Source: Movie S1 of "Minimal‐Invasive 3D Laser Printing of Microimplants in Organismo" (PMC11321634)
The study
The authors inject a light-curable, PDMS-like ink (IP-PDMS) into living fruit fly and medaka fish embryos, solidify it in place with UV light or 3D laser printing, and test how the embryos and their tissues respond to the implants.

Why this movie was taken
It follows one early wild-type (OregonR) Drosophila melanogaster embryo, dechorionated, mounted on a cover glass under hydrocarbon oil, and injected with ink at the extreme anterior pole less than 1 h after fertilization. The ink was then cured into a solid elastic sphere by 60 s of UV light; in the paper, such embryos are compared with embryos whose droplet was left uncured. This is a single panel of transmitted light in greyscale, with no fluorescent marker. Filming covers the period around cellularization, when the early embryo forms its first cell layer. The printed clock runs from 0 to 120 min, about 1 min per frame. Scale bar 100 µm. The anterior pole is probably at the left, but no label says so.

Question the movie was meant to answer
How do the embryo's surface layer and the cured sphere behave over this period, and does development near the sphere look the same as elsewhere in the embryo?

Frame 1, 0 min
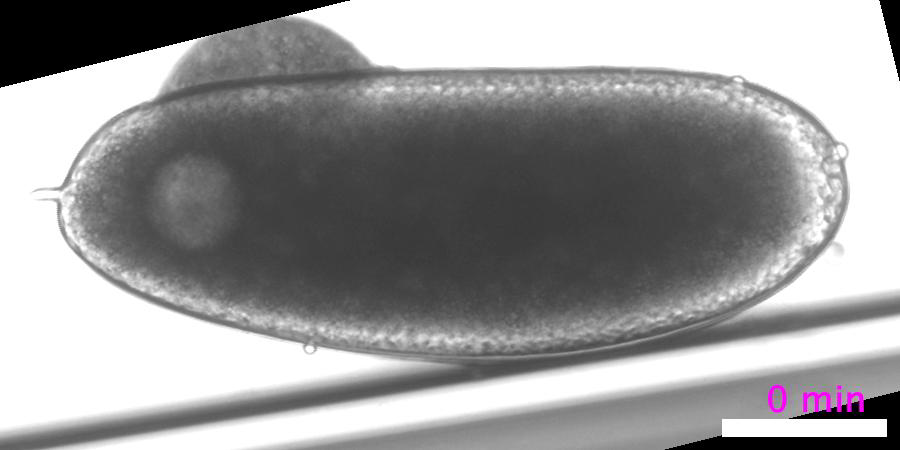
This embryo is still a syncytium, or close to one: after fertilization its nuclei divide without cytokinesis in one shared cytoplasm, and most migrate to the surface. There, in normal development, the plasma membrane grows inward between some 6,000 nuclei after the 13th division. Microtubules, actomyosin and membrane delivery drive this ingrowth, which makes a columnar epithelium in about an hour, and gastrulation follows.

At present the yolk-rich interior scatters light and looks dark, while a thin, clearer rim of periplasm lies beneath the vitelline membrane. The rim is grainy and scalloped, with no regular row of cells or inward-moving membrane front, so the embryo is probably at the syncytial blastoderm stage; individual nuclei cannot be resolved. Rounded profiles at the pole away from the sphere may be pole cells, the germline precursors. The opposite tip carries a small spout resembling the micropyle, supporting that end as anterior.

The cured sphere, about 50 µm wide, sits in the anterior yolk, separated from the nearby cortex, which still forms a continuous rim. The experiment tests whether a solid elastic body here disturbs cellularization or later tissue movements, and whether those movements displace it. The distant cortex serves as an internal comparison.

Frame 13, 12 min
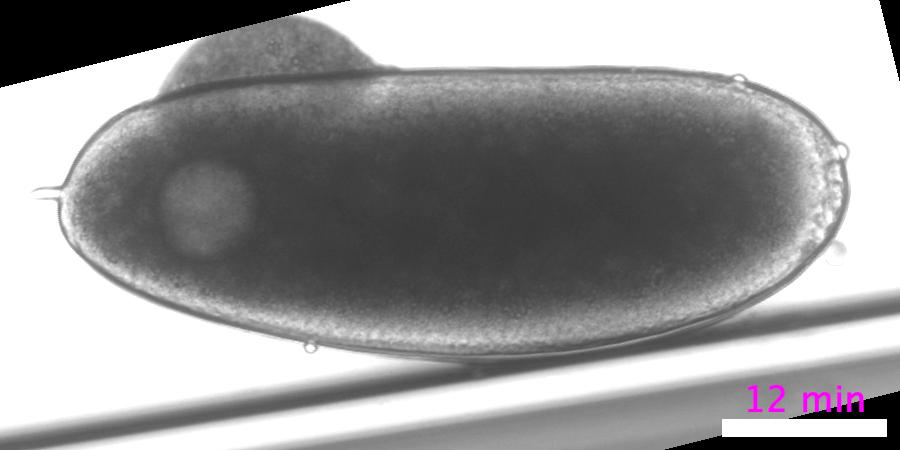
The syncytial cortex changes state: the scalloped, coarse periplasm gradually becomes smoother and finer-grained, with most of its bright mottling gone by 10-12 min. It does so around the whole embryo, anterior tip included. This probably reflects a nuclear division cycle. In syncytial blastoderms, the actin caps and surface bulges above interphase nuclei flatten during mitosis, and nuclear envelopes partly break down. Entry into the long cycle 14 interphase could also give a smooth surface, and chromosomes cannot be seen here to decide. No cellularization front is visible yet. Rounded profiles at the posterior pole keep their outlines while the neighbouring cortex smooths, supporting their identity as pole cells, which are already enclosed by membrane.

The cured sphere stays still for 10 min, then moves about 10 µm by 12 min, posteriorly and toward the lower flank in similar measure, without changing shape. It is probably carried by yolk flow; in younger fly embryos, cortical contractions in each nuclear cycle drive bulk flow of the interior [PMC10645513]. The anterior rim stays continuous, so the cortex near the sphere shows no obvious defect.

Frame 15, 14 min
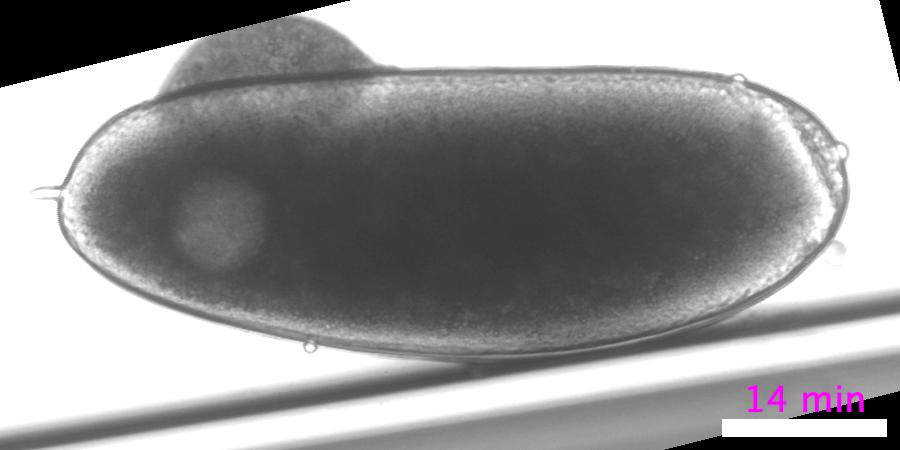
The posterior cortex contracts and pulls away from the vitelline membrane. A perivitelline gap begins to open by 13 min and is wide by 14 min, with a flattened, oblique cortical edge. The rounded profiles, probably pole cells, now lie in this gap, outside the retracting cortex. In other syncytial fly embryos, Cdk1 falling at mitotic exit lets Rho-driven actomyosin contract the cortex and push cytoplasm and yolk. That mechanism would fit here and strengthens the division-cycle reading of the earlier smoothing. Posterior midgut invagination is unlikely, since no cell layer has formed.

The contents flow with it: yolk shifts toward the lower flank, where the clear rim thins, while the rim along the opposite flank broadens. The sphere travels a further 14-15 µm, more toward that lower flank than posteriorly, at a fairly steady 7 µm/min and without deforming, so it probably rides this flow as a passive body. The anterior cortex stays continuous and close to its membrane.

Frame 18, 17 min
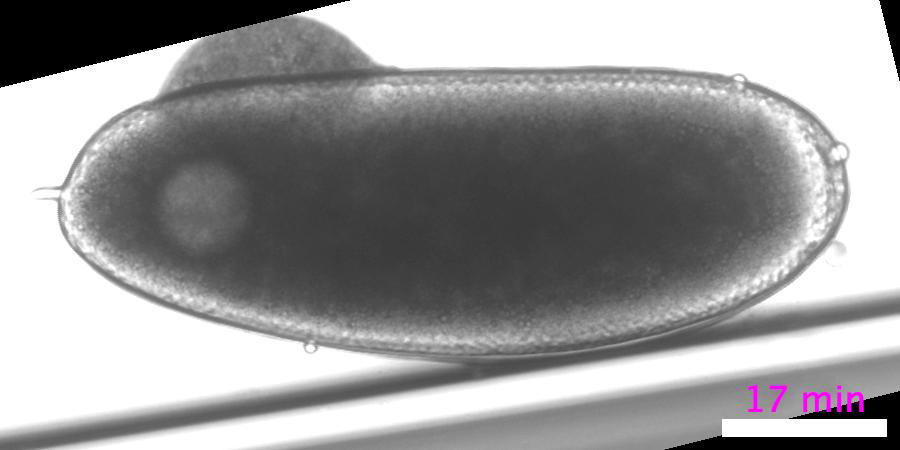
The posterior cortex relaxes and spreads back toward the vitelline membrane. The perivitelline gap narrows a little by 15 min and shrinks to a thin slit by 17 min, with the probable pole cells confined in it. Yolk flow reverses: the clear rim on the lower flank thickens again while the opposite rim thins. The sphere turns with it, shifting only about 4 µm by 15 min, mostly toward the upper flank. It then moves about 15 µm toward the anterior and the upper flank, at 7-8 µm/min, and ends some 6-7 µm from its starting place. A body this passive is effectively a tracer of the yolk flow.

The periplasm also becomes coarse and beaded again along both flanks and at the anterior pole. Actin caps probably reform and the surface bulges over daughter nuclei entering interphase. Smoothing, contraction, relaxation and re-beading together favour one mitosis over the smooth-surfaced cycle 14 alternative, though its number remains unknown. The tip beside the sphere recovers its texture about when distant cortex does, so it appears to have passed through this division with the rest of the embryo.

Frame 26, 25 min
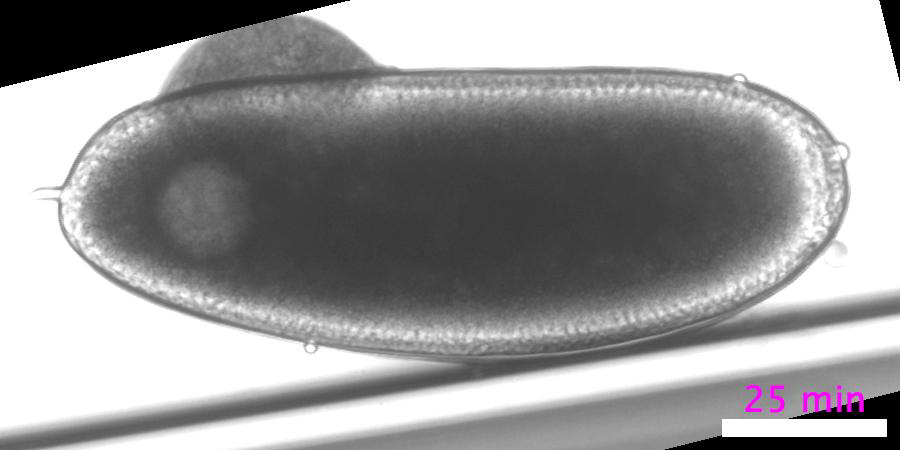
The cortex settles into interphase with more nuclei than before, and becomes more ordered. From about 20 min the yolk withdraws from the surface and the clear periplasm broadens and brightens, most evidently along the lower flank and at both poles. By 24-25 min the coarse beading along both flanks has become a more regular series of fine radial streaks, probably evenly spaced nuclei with their cytoplasmic domains, organised by centrosomal microtubules that help exclude yolk. These units sit about 7 µm apart, against 9-10 µm at the start. A fall of about 1.4-fold is what one doubling of surface nuclei should give, so the contraction at 14 min was a real division. Some 6,000 nuclei over an embryo this size would also lie 6-7 µm apart, so the trunk has probably entered cycle 14. No membrane front is visible.

The anterior pole looks different: its units are coarser and, on the upper side, roughly 11-12 µm apart. Nuclei may be sparser there, perhaps lost or pushed aside at injection or by the sphere, although the curved pole makes the spacing hard to read.

The sphere stays within roughly 2-3 µm of one place and keeps its shape, as expected for a passive tracer once cortical contraction and bulk yolk flow subside.

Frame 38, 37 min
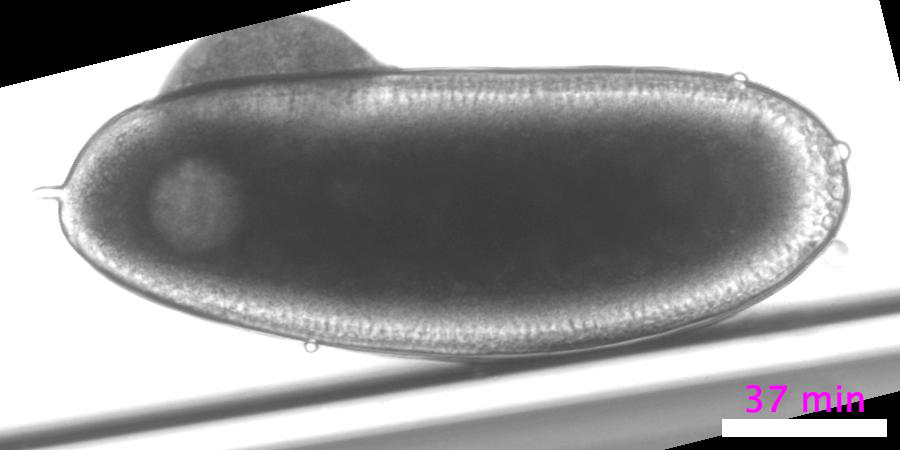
The anterior cortex probably enters another mitosis, while the trunk stays in interphase. Until about 31 min the embryo changes little. Then, from 33-34 min, the coarse beading at the anterior pole fades into a finer, smoother rim, first within some 20 µm of the tip on the lower side and 100 µm on the upper, as it did before the previous contraction. By 37 min the smoothing is spreading backward along the lower side. Regular radial streaks persist along both mid-flanks at an unchanged spacing of about 7 µm.

The trunk has already reached a cycle 14 spacing, so a division confined to the front would be an extra, local one. It starts about 24 min after the earlier smoothing began. Anterior nuclei looked sparser beforehand, which offers a possible cause: in fly embryos with uneven nuclear density, low-density regions often undergo a partial extra division [PMC12678481]. Whether injection, curing light or the sphere lowered the density here cannot be told. Chromosomes are not visible, so the division is inferred. Posteriorly, the probable pole cells stand out more sharply, but no wide perivitelline gap or membrane front is visible.

The sphere drifts about 2 µm posteriorly by 29 min, then roughly 7 µm anteriorly by 37 min, undeformed. This suggests renewed slow yolk flow before any obvious contraction.

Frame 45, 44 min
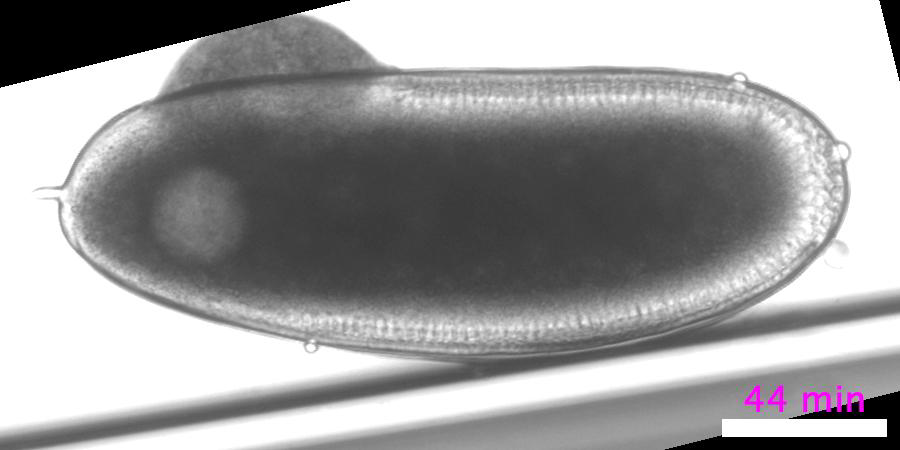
A slow mitotic wave is probably sweeping back from the anterior pole. The smoothing that began at the tip reaches about 120 µm along the lower flank by 40-42 min and about 160 µm by 44 min. On the upper side it passes beneath the external droplet to about 200-220 µm by 43 min. A second change follows it: yolk moves outward and the clear rim thins, first at the tip around 39-40 min, then farther back, darkening the lower anterior rim by more than a quarter. Rim thinning and yolk movement also accompanied the division at 14 min, so this is probably the contraction of mitotic exit, now confined to the front of the embryo.

The trunk takes no part. Both mid-flanks carry an even row of radial units, probably nuclei with their domains, beneath a finer, darker outer band. Their texture does not fade and the posterior cortex does not contract, as expected of nuclei held in the long cycle 14 interphase. No advancing membrane front can be identified.

The undeformed sphere drifts about 3 µm anteriorly by 40 min, then turns and moves about 9 µm posteriorly and toward the lower flank, much as it did during the first contraction but more slowly. The probable pole cells remain in place.

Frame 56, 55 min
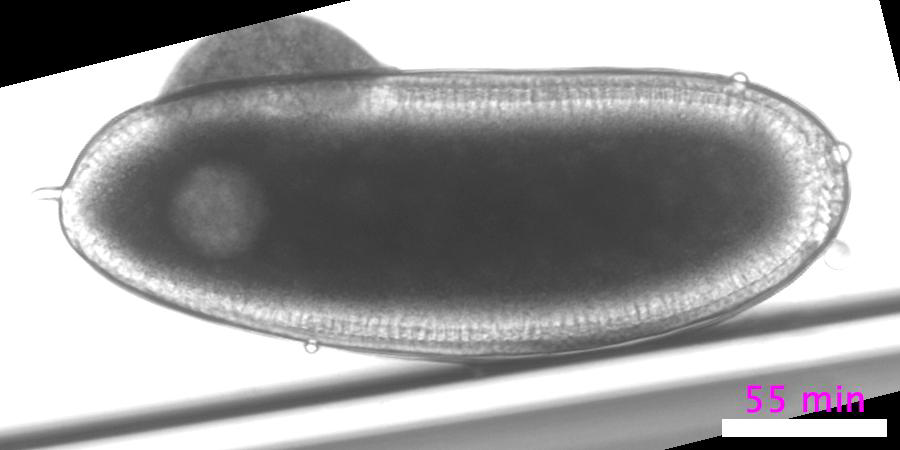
The anterior wave stops, and the anterior cortex returns to interphase. Smoothing and rim thinning end about 47 min at a border some 160-180 µm along the lower flank and 220-240 µm along the upper, measured from the tip. That is roughly the front 30-40% of the embryo. Radial units persist right up to the border on the lower side; the upper border lies near the edge of the external droplet, so its place is less certain. Yolk then withdraws, the clear periplasm broadens, and small units reappear by 51-55 min. Beside the upper anterior pole these are about 7-8 µm apart, against roughly 11-12 µm before. The closer spacing supports an extra anterior nuclear division, which raises local density to about that of the trunk. The spacing on the lower side of the pole is too irregular to test this.

The trunk never left interphase. Both flanks keep their radial units, and a fine broken line now runs within the layer along the upper flank. It could be an early furrow front or the edge of the nuclear row; steady inward movement would identify cellularization. The anterior has just restarted interphase, so it should lag.

The undeformed sphere moves about 9 µm posteriorly by 48 min and 2-3 µm more by 51 min, then stops, as the anterior yolk retreats.

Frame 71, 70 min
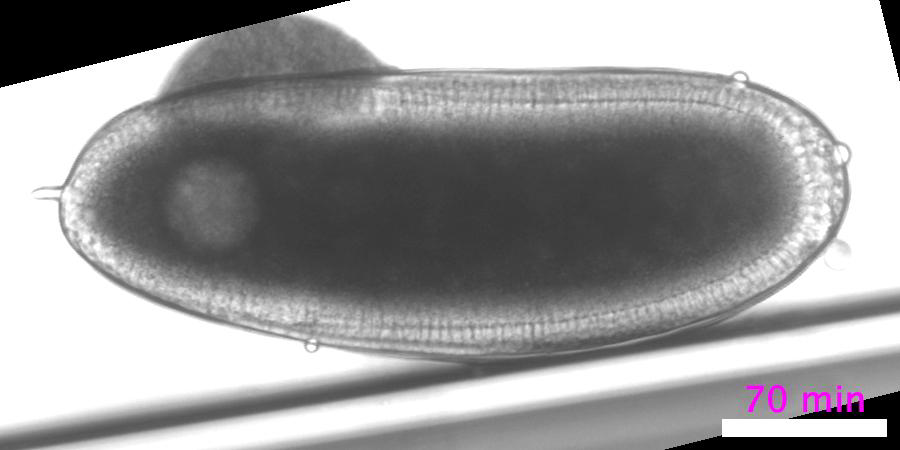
The flanks are now probably cellularizing. The fine broken line within the layer sharpens into a nearly continuous dark line, first clear along the lower posterior flank by 65 min, then along much of both flanks by 68-70 min. It lies roughly 13-19 µm below the surface with radial boundaries meeting it, as expected of furrow tips joined by an actomyosin network, with membrane delivery extending the lateral walls. On the clearest stretches the line deepens by several micrometres over this interval. The trunk has shown no contraction since 14 min, so that event was probably mitosis 13 and this is cycle 14.

The anterior cortex is out of step. It stays continuous and beaded with no front line, and along the lower flank the line fades toward the region that smoothed between 33 and 47 min. Nuclei that divided once more restarted interphase some 30 min after the trunk, so a late front is the expected result. Curvature and the external droplet could hide a shallow one.

The sphere holds still until about 62 min, then drifts some 4-5 µm anteriorly and slightly toward the upper flank, undeformed, probably with slow yolk movement. The pole cells stay at the posterior tip, with no sign of gastrulation.

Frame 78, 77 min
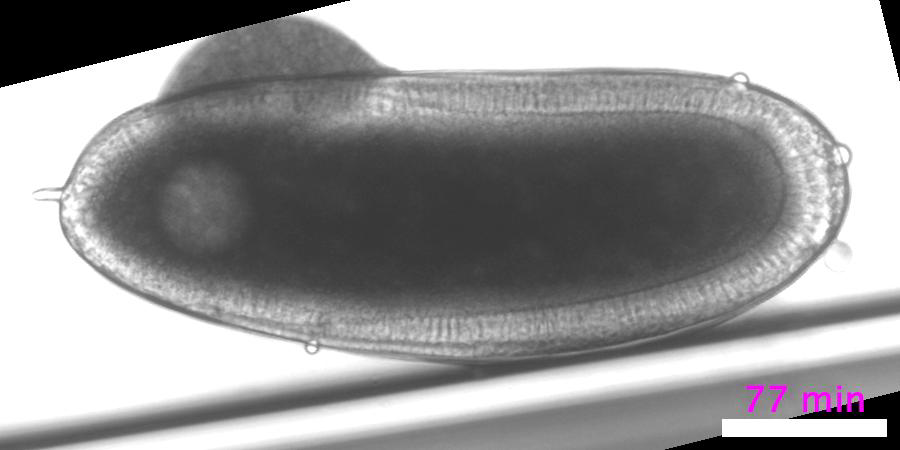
The embryo is now clearly cellularizing, and the steady inward advance I was waiting for has appeared. The furrow front along the trunk moves from within the clear layer toward the yolk, gaining roughly 6-9 µm along the upper flank and about 10 µm along the lower posterior flank in 7 min. By 75-77 min it also curves continuously around the posterior pole beneath the pole-cell region. Its tips lie about 25-30 µm deep on both flanks, and the units above look taller, so cell walls are lengthening around the nuclei. A rate near 1-1.5 µm/min fits the fast phase of cellularization, which in other fly embryos has a maximum rate about 2.4 times that of the slow phase [PMC5786337].

The front becomes shallower toward the head along the lower flank, about 14 µm deep near the border where the anterior wave stopped, and cannot be followed beyond it. The anterior cells are therefore probably behind the trunk, as their extra division predicts, and not simply hidden by focus. Their cortex beside the sphere stays continuous.

The undeformed sphere drifts about 5 µm anteriorly, possibly carried by yolk that the advancing posterior layer displaces.

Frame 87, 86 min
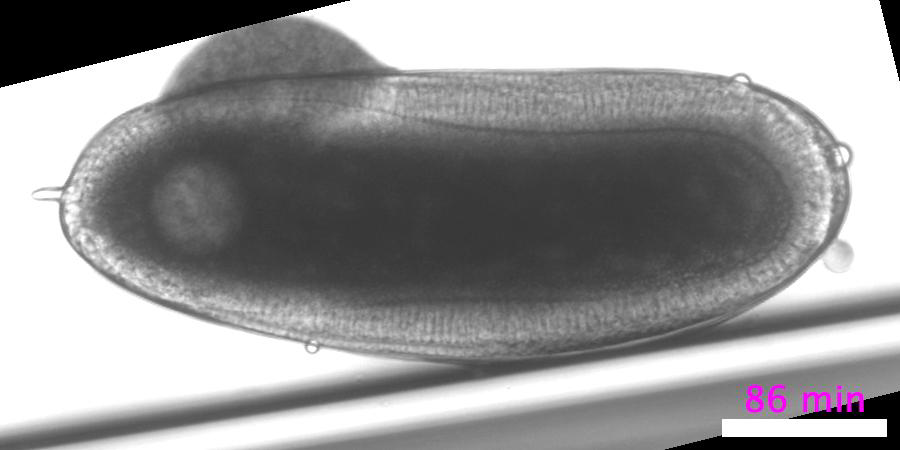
The trunk cells are nearing full height, as the furrow front carries their lateral walls deeper into the yolk. Along the upper flank the front goes from about 25 to 36 µm deep in 9 min, roughly 1.2 µm/min, and mid lower-flank depth reaches about 33 µm. In other fly embryos, cells close basally at about 35 µm, when actomyosin rings at the furrow tips constrict; closure itself is not resolved here.

The front can now be followed farther anteriorly along the upper flank, where it lies shallower, so the row is continuous with the trunk but grades into younger cells. Around the anterior pole beside the sphere, the cortex stays intact and granular, and no continuous front can be read yet. The anterior therefore still lags the trunk, by 15-20 µm of depth at least.

The posterior layer behaves differently: after about 83 min its inner edge shifts outward by some 4-5 µm, and the front blurs along the lower posterior flank. This may be early tissue movement pushing yolk back, though no invagination is visible.

The undeformed sphere drifts only 3-4 µm anteriorly, probably with displaced yolk.

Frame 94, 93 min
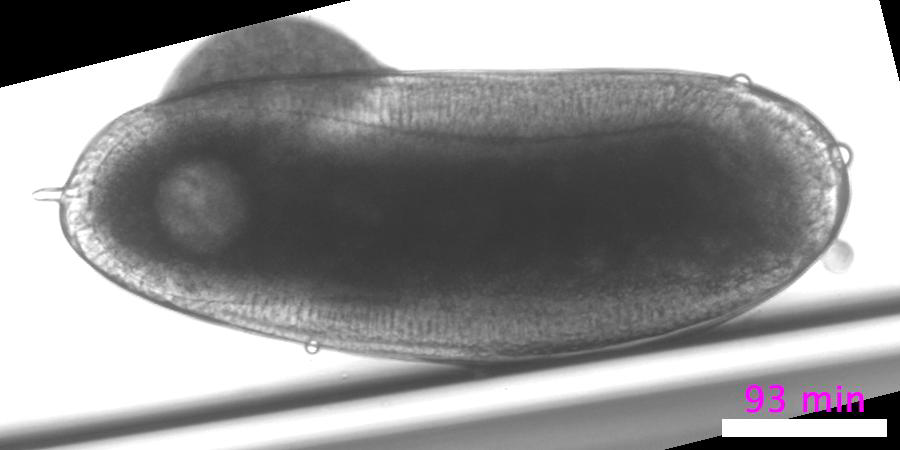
The two ends of the embryo are now at different stages: the trunk passes from building its epithelium to moving it, while the anterior pole is only now cellularizing. Beside the tip a furrow front becomes readable at about 90 min and lies some 13-16 µm deep by 93 min, with short radial walls above it. The trunk front passed this depth at about 65-68 min, so the anterior cells run roughly 25 min late, close to the delay of their extra division. On the lower side of the pole the front is still shallower.

Mid-trunk cells on the upper flank reach about 40-43 µm, beyond the usual closure depth, so tissue displacement or cell elongation may now add to furrow growth. Farther back, the front fades around the posterior pole from about 88 min, its radial boundaries tilt and lose order, and the lower posterior flank turns grainy. The posterior cell layer shifts several micrometres outward, narrowing the perivitelline gap, and yolk advances behind it. This strengthens the earlier suggestion of gastrulation onset. No fold is visible here, and cells leaving the focal plane could also blur the front.

The undeformed sphere moves only about 3 µm posteriorly, reversing its drift as yolk shifts that way.

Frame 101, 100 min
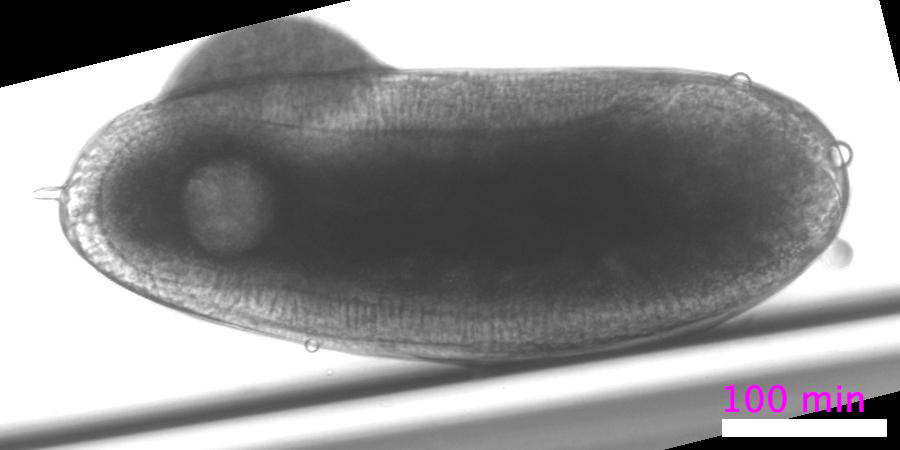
The trunk now looks more like a deforming epithelium than one still building its walls, and gastrulation has probably begun there before the anterior cells are finished. On the mid-upper flank the basal edge retreats from about 43 to 36 µm deep, so the earlier extra depth was at least partly reversible displacement or stretching, not just furrow growth. Farther back, the edge bends toward the surface and disappears, while cell boundaries tilt strongly and lose their order. This flatter flank is probably dorsal; in other fly embryos, germband extension and the tilting posterior midgut plate shorten and displace cells there. No fold is resolved, and a few rounded profiles along the upper posterior rim could be pole cells shifting dorsally, but they cannot be tracked.

Around the anterior pole the furrow front continues inward. By 96-100 min it is a continuous dark arc around the tip, about 20 µm deep there and nearer 10 µm on the lower side, with short radial cell walls above it. Anterior cells thus cellularize late, in place, next to the retreating sphere.

The undeformed sphere barely moves until 95 min, then travels about 14 µm posteriorly at roughly 3 µm/min. Anterior yolk retreats with it, which fits passive transport by displaced yolk. The nearby cortex shows no tearing or attachment to the sphere.

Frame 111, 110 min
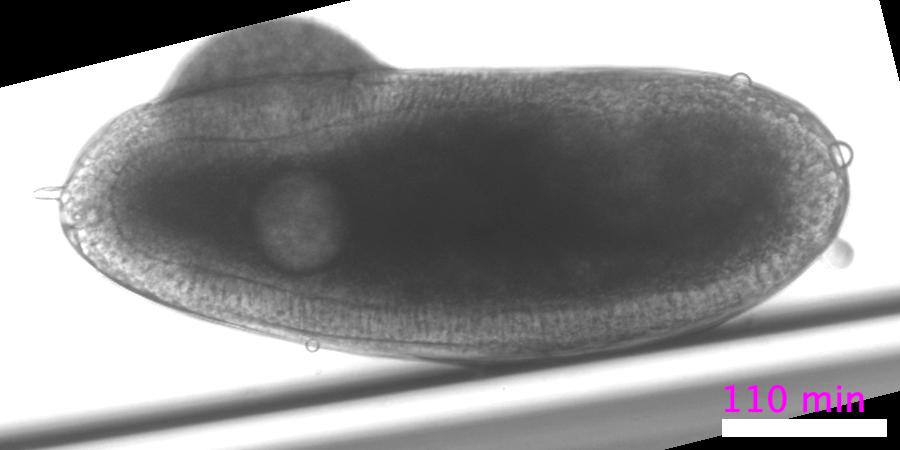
The embryo is reshaping its epithelium, and the pattern now fits gastrulation with germband extension more closely, although no fold is resolved. The mid-upper, probably dorsal, cell layer thins from about 36 to 20-25 µm with steeply tilted boundaries, as yolk bulges into the space. Posteriorly, yolk leaves the pole, its clear rim thickens, and a pale zone indents the dorsal yolk; this is probably germband or posterior midgut tissue moving in. I cannot follow the pole cells.

The anterior cells are still lengthening while the trunk deforms. Their front near the tip deepens from about 20 to 28 µm, roughly 0.8 µm/min and slower than the trunk's fast phase. It joins a continuous basal edge on both flanks, roughly 35 µm deep on the upper and 25 µm on the lower. The anterior is thus completing its epithelium about 25-30 min late, during movements that normally follow cellularization. A few rounded profiles persist at the extreme tip and may be dividing or disturbed cells.

The sphere travels about 45 µm, posteriorly and slightly toward the lower flank, at 4-5 µm/min before slowing after 107 min. It stays rounded as anterior yolk narrows behind it, so tissue-driven yolk flow probably carries it.

